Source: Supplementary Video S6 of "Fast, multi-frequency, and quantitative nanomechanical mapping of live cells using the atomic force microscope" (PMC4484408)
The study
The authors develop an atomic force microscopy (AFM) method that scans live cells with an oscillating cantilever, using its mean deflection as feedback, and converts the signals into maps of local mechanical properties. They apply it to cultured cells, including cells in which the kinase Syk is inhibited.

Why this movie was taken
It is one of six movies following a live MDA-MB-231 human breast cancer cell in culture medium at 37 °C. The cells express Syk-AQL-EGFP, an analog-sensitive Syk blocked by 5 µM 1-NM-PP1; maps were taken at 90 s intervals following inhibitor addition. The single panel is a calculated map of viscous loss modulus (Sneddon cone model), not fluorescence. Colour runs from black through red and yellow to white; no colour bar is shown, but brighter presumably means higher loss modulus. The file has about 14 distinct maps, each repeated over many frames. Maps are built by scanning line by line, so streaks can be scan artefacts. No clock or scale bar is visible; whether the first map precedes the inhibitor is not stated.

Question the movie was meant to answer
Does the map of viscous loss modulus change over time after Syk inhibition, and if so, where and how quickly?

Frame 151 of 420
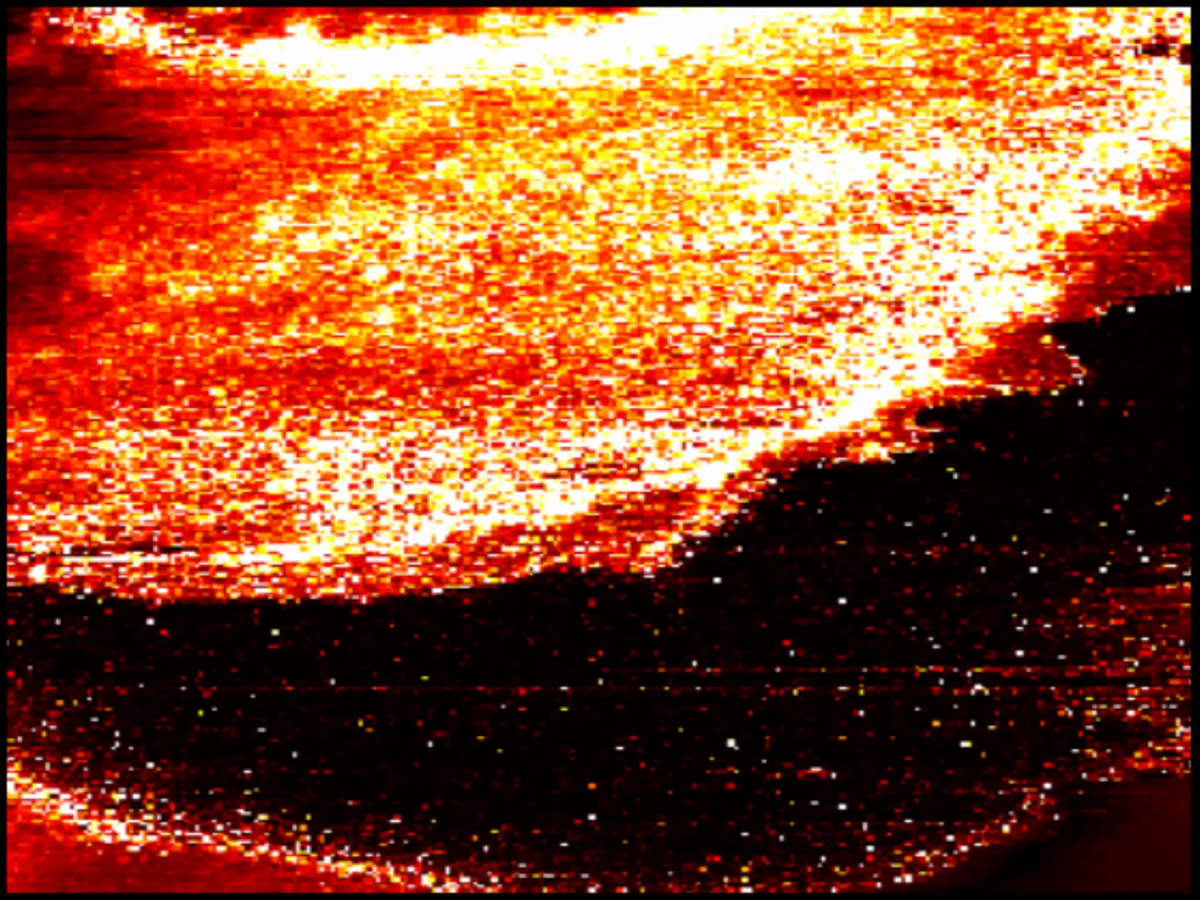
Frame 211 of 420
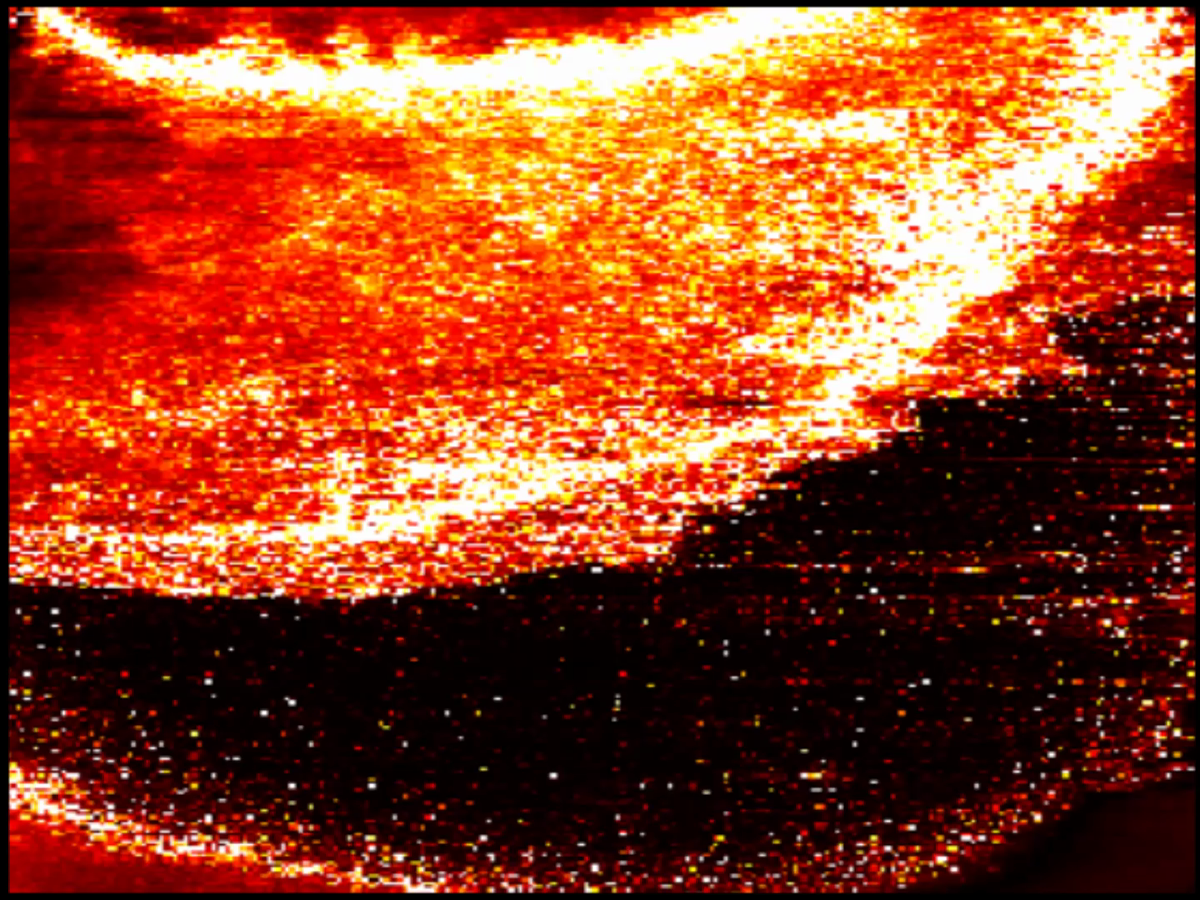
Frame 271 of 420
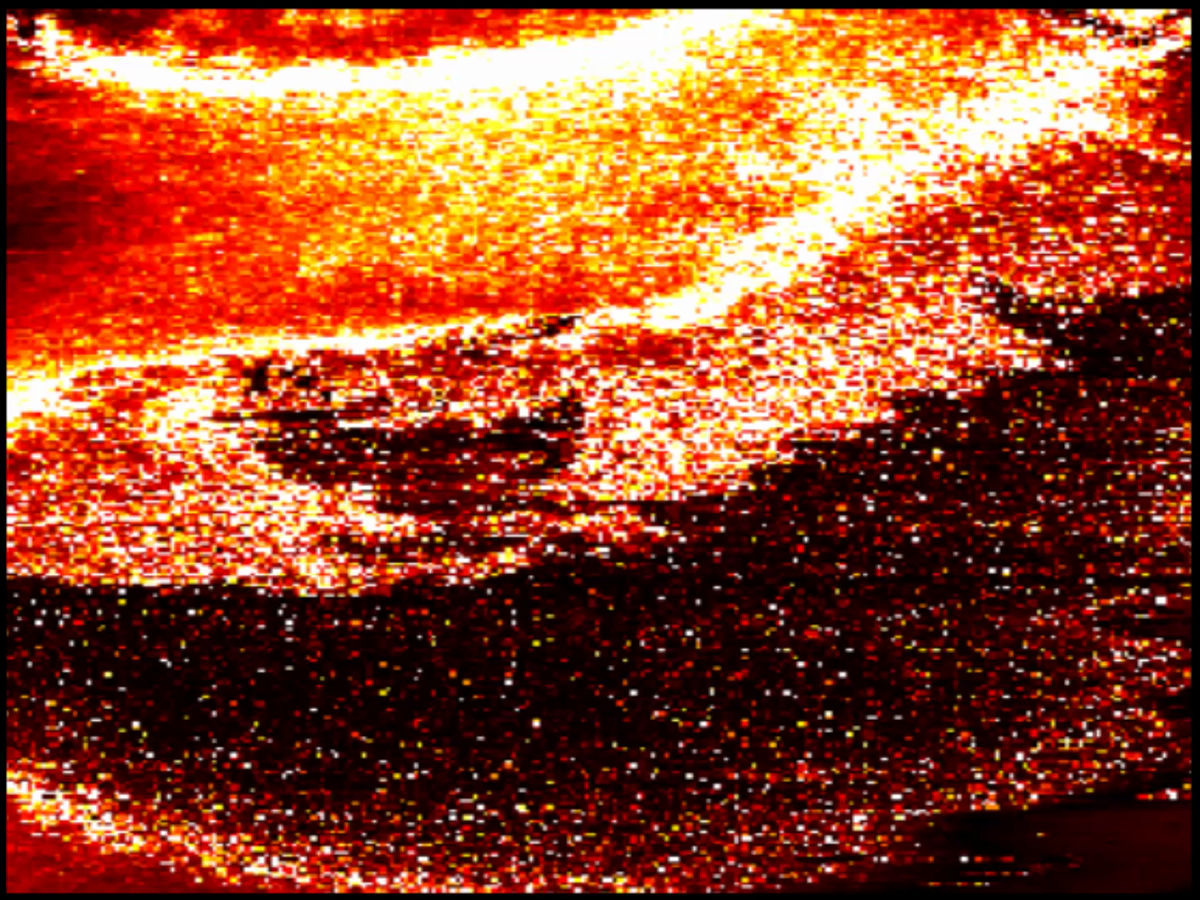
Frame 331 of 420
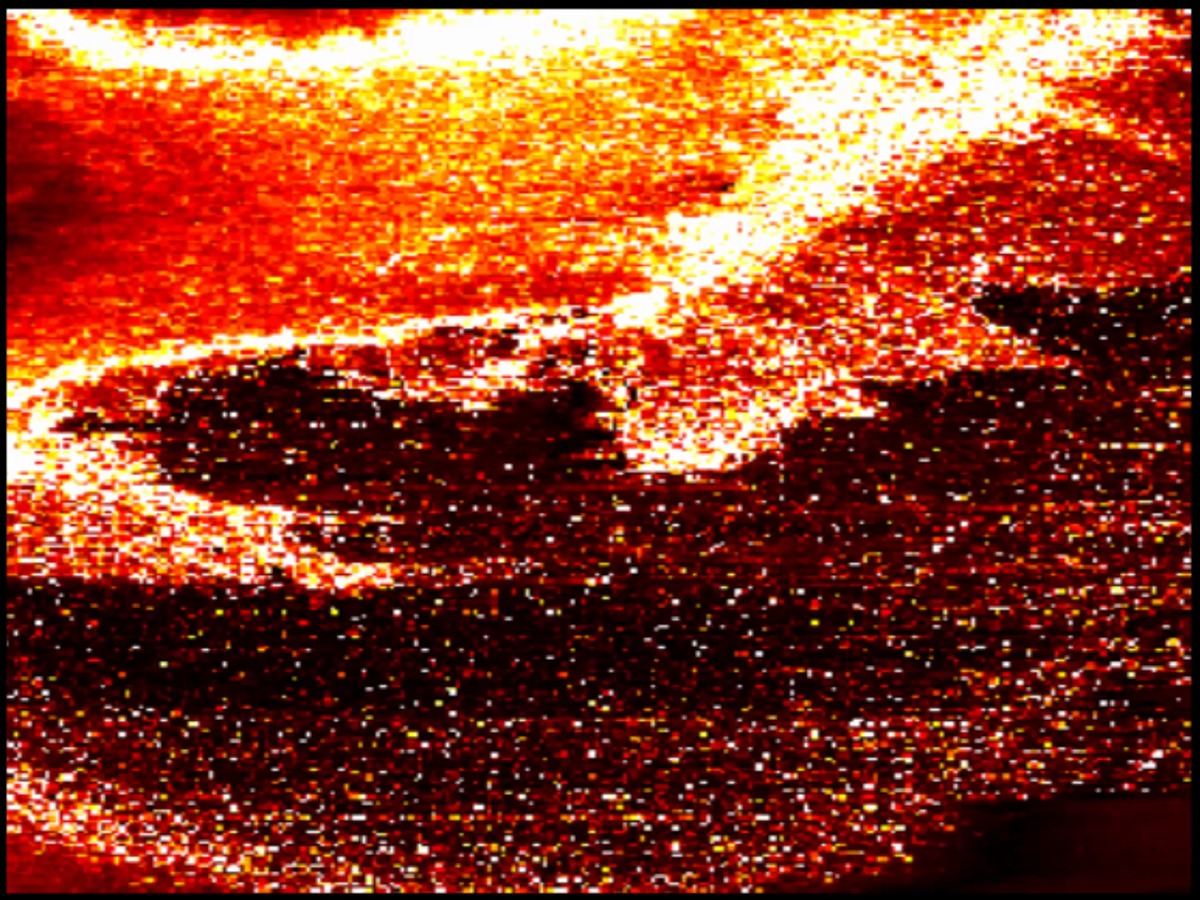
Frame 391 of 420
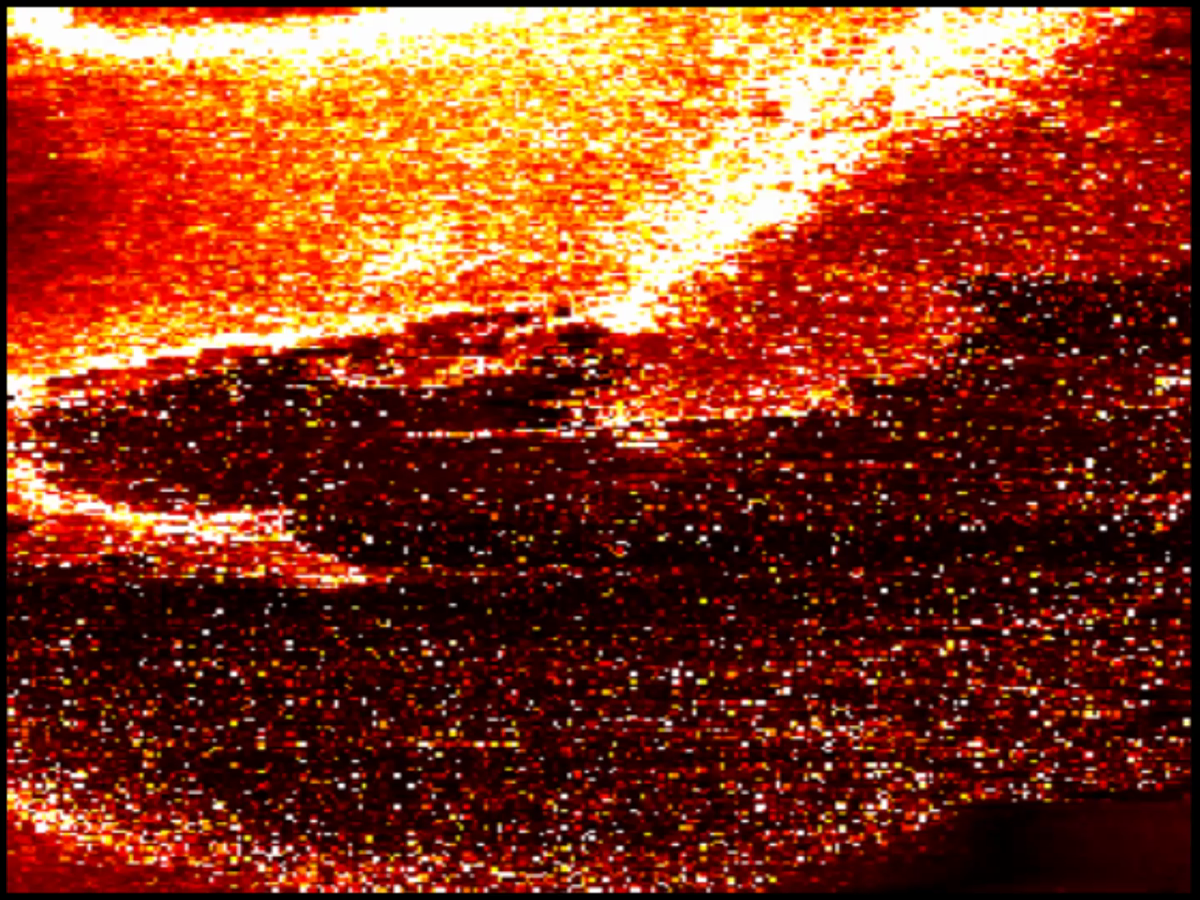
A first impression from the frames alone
The peripheral sheet opens from inside before its rim gives way. Seen: the sheet is continuous at frames 211 and 246. At frame 271 an area inside it falls to near dish-like loss while a strip of rim still lies outside, and by frame 301 that strip is gone. Established: cells usually retract by releasing the edge, but thin lamellae stretched between contractile actin and adhesions can perforate. Inference: the sheet tore or thinned at its weakest place instead of peeling from its edge. The notes report the same site as a hole in the companion deflection movie (S1). Repeated AFM scanning could have caused or helped the rupture.

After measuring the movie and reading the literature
A retracting cell's edge opened from inside
In one breast cancer cell, about 12 minutes after the first map labelled as drug-treated, a hole opened inside the flat margin while a ragged strip of outer edge was still in place, and part of that strip was gone in the next map, 90 seconds later.

The cause of this event could not be tested: there is no height map for this cell, no membrane label, and no unscanned or vehicle control. What follows is one event in one cell.

A spread cell usually gives up its margin by releasing the edge. Here the flat margin opened behind its edge. In maps 8 and 9 the sheet is unbroken. In map 10 a dark area of 1,400 pixels lies inside it with no link to the open dish; in map 11 it is continuous with the dish (2,153 linked pixels, 33 isolated). The enclosure holds at 8 of 9 settings tried in three channels and leaks at the loosest S6 threshold. In map 10 the hole is not yet fully dish-like (S4 0.80 against 0.99). The outer strip is ragged, mostly 5-13 pixels wide. Its right-centre part is then largely lost; the left persists as a pointed flap.

The other five movies show the event at the same map, but they are channels of the same scan and not repeats. In deflection, bright cables border the opening, strands cross it, and the body has recoiled to a new straight ridge. The first reader placed the hole in the thin fringe. Overlay shows the main hole spanning the old ridge and sheet inside it; only a smaller fissure lies in the fringe.

A map takes 90 s, so order within it matters. Upper-row similarity of successive maps alternates up to map 10, as expected if lines ran alternately down and up; map 10 then reached the hole before the strip. The alternation is not clear afterwards. I put interior opening before rim failure at about 80%.

The proposed reason is weaker. Before opening, one map (S4) suggests softer sheet at the site, while another (S5) is higher there, so thinning is not shown. The probe pressed with about 1.5-2.5 nN, and the lower fissure runs nearly along the scan lines, so scanning may have started the tear. The other cell, Fig. 6, retracts without a hole.

S6 itself is probably mislabelled. In Fig. 6 the dish is dark only in the indentation row; it is dark in S6 and white in S4 and S5, and the supplement's text lists indentation last. The hole stands; a statement about viscous loss does not.

The paper mentions retraction and adhesion loss, not this sequence. Tension-driven holes with actomyosin borders are known in endothelial cells (PMC5490010). What remains new is one case in a retracting cancer cell.

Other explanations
1. Probe-started tear. For: contact scanning at about 1.5-2.5 nN; nine earlier passes over the site; lower fissure is long (aspect 5.6) and within 3.5 degrees of the scan lines while the rim tilts about 10 degrees. Against: curved, cabled border, and opening together with a large recoil of the body. As main trigger about 40%. Test (unscanned cells) cannot be run.
2. Feedback or tip-off artefact with no hole. For: hole not fully dish-like in map 10, A0 below dish, tip off the surface at the right wall. Against: it persists and grows in maps 11-14 and joins the dish. About 8%.
3. Rim broke first. For: 90 s sampling, ragged strip, leak at S6 0.25. Against: closed at 8 of 9 settings, and inferred scan order. About 15%.
4. Ordinary edge release. Against: the left outer boundary hardly moves while the interior opens. About 5%.
5. Body recoil leaving an attached band behind, without tearing. Same geometry and overlapping the favoured reading; about 25%. Needs height or membrane label.

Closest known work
PMC5490010 (opened, passages) is the nearest: holes through thin endothelial cells open under spreading tension, widen, and are edged by an actomyosin cable; includes AFM maps of stiff borders. Same: opening inside a thin adherent sheet with a distinct border. Differs: toxin-relaxed endothelial cells and holes of limited size. What is left as new: one retracting cancer cell in which an internal opening comes before loss of part of the rim.
PMC4484408 (opened): same movies; reports retraction and adhesion loss, not this sequence.
PMC10959525 (not opened, abstract opening only): membrane tension and bending rigidity set the start and size of such tunnels.
PMC8185649 (not opened, abstract opening only): endothelial cells recognise and seal transcellular holes; this one stays open in the four maps that follow.
Searches were limited and two returned mostly eye-surgery or materials papers, so absence of a match is weak evidence.

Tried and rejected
Display-threshold artefact: rejected at 8 of 9 settings; leaks at S6 0.25. Repeated or blended frames: rejected. Hole only in the thin outer fringe: rejected. Pre-thinning: not supported, and S4 and S5 disagree in direction. Reading S6 as loss modulus: doubtful. The inverse relation of S6 with S4 (Spearman about -0.9) does not by itself tell which is indentation. Scan alternation after map 10: not clear.

